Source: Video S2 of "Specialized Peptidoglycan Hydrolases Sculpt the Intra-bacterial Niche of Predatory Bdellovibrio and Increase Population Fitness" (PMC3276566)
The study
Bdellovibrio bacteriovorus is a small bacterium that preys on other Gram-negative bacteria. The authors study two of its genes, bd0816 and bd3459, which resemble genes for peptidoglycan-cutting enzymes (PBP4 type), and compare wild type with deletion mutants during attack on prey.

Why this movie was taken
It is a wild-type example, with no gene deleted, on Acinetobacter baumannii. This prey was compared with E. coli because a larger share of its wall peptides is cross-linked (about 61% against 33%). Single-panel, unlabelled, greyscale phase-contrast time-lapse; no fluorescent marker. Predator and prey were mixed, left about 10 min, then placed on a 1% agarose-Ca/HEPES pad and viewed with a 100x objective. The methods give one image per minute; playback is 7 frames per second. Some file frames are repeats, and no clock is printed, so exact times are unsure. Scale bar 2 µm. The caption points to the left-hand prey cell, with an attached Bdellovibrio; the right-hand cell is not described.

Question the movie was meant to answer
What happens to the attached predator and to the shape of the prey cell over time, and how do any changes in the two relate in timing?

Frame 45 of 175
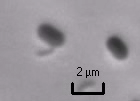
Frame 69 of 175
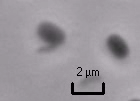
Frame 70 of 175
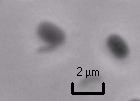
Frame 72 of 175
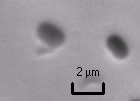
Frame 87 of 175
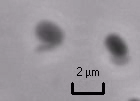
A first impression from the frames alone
Most prey rounding happens while the predator is still outside; entry is a late, separate, fast step. Seen: the prey goes from a straight-sided rod to a broad oval between about frames 33 and 95 while a rod-like predator still projects from the same site. The projecting body is then lost within only 3-4 distinct camera images (about frames 101-113). Inference: rounding cannot be caused by the bulk of a predator inside, so something acting from the contact, plausibly secreted peptidoglycan-cutting enzymes, must loosen the whole wall before the body passes. The gap, about 18 min if images are 1 min apart, makes wall softening a possible precondition for entry. This is one cell, and order does not prove cause.

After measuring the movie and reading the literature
Prey widens before the predator climbs in
A rod-shaped prey bacterium becomes a wide oval over about 18 minutes while most of the attached predator is still outside, and the predator then slips in within about 3 minutes; the source paper already reports this order from 50 attacks.

In this attack (one cell) the first reader saw correctly: the attached Bdellovibrio changes the shape of its Acinetobacter prey while most of the predator is still outside, and the body then goes in quickly. Of 175 file frames, 49 are distinct images, nominally one minute apart. Prey width holds at 0.88-0.96 um until frame 36, climbs to 1.30 um by frames 100-104, and rises no further at entry. The neighbour stays at 0.94-0.98 um until another body touches it, and three thresholds agree. The predator projects 0.7-0.8 um at frames 100-104, is a stub at 107, and is gone by 114. Its exposed length had already fallen somewhat, at least partly because the prey edge swells over it.

Widening starts before body loss in 4 of 4 wild-type attacks followed, but is nearly finished beforehand only in this one. In S1 and the left S6 E. coli cell about half comes earlier, and in S5 Acinetobacter 40-75%, depending on focus. Marked widening is absent in 0-for-2 double-mutant movies: S4 prey stays near 1.0 um and S3 near 0.9 um. Entry there rests partly on captions, because other predators lie nearby.

Cause is not seen. Secreted wall-cutting enzymes are the best explanation, from the mutant and from print: double-mutant prey hold predators yet stay rod-shaped, and predators lacking Bd3460 round prey that they cannot enter. Softening as a precondition fails in its strong form, since the mutant enters unrounded Acinetobacter, more slowly (7.96 against 5.66 min). Whether the tip breaches the outer membrane before widening cannot be told from phase contrast.

None of this is new. The source paper reports that Acinetobacter begins rounding on average 10.7 minutes, and up to 26, before invasion, that rounding finishes 4.1 minutes before entry is complete, and that wild type never entered before rounding (N = 50). Figure 3D shows it, and Figures S3, S5 and S7 give the times. This cell's roughly 18-minute lead lies within that range.

One side measurement was not found in the text. Acinetobacter gained projected area in 2 of 2 cells (about 35-49%), while E. coli area stayed constant in 2 of 3. The third E. coli cell rose some 15-20%, one Acinetobacter cell was already growing, and flattening is uncontrolled, so this is a weak lead.

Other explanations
1. Predator bulk inside pushes the prey wide: about 3% as main cause. For rejection: most of the body is outside during widening in S2, and mutant-invaded prey hold the predator yet stay rod-shaped. Against rejection: in S1, S5 and S6-left part of the widening coincides with entry. 2. Tip breaches the outer membrane before visible widening and enzymes act from there: about 50%, not testable in phase contrast; compatible with the best explanation, and delta-bd3460 predators were suggested to breach it. 3. Focus or threshold artefact in S2: about 2%; neighbour flat, three thresholds agree. 4. Pad or osmotic swelling unrelated to the predator: about 3%; the S2 neighbour did not widen before another body touched it. Turgor may provide the force after wall loosening (inference). 5. Wall softening as a necessary precondition for entry: about 5%, contradicted by the mutant as far as visible rounding reports softening; other enzymes could still soften the wall locally without rounding it.

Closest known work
Nearest: PMC3276566 (source; passages read): same order, same prey, N = 50, same enzyme explanation, with the mutant. Left as new: only a frame-by-frame width curve for one cell. PMC4686830 (opened, passages): predators lacking Bd3460 round up and stay outside, yet the prey rounds; differs in using a self-damaging mutant. PMC11003981 (opened, passages): predators lacking Bd0875 leave about 10% rounded, dead, empty E. coli prey; differs in species and gives no wild-type A. baumannii timing; those empty bdelloplasts were smaller than invaded ones. PMC10127604 (opened, passages): Bd3285 cuts prey septa; different enzyme. PMC10225642 review (opened, keyword search found no match).

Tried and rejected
A top-hat mask for the predator failed in over half the images, so a column ridge detector was used; it reads low in defocused images 89-96 and has a floor (up to 0.37 um at frame 157). Automated tip tracking gave false picks and was checked by eye. S6 was segmented by watershed after the first draft: two images split wrongly (7, 14) and its control cell area shrinks late as it leaves the crop, so late control values are not used. Right-hand cell of S2 is not used as a control after frame 89 because another body touches it. S5 widths vary with focus (1.15 sharp against 1.30 soft within a few images), so no single S5 fraction is claimed.

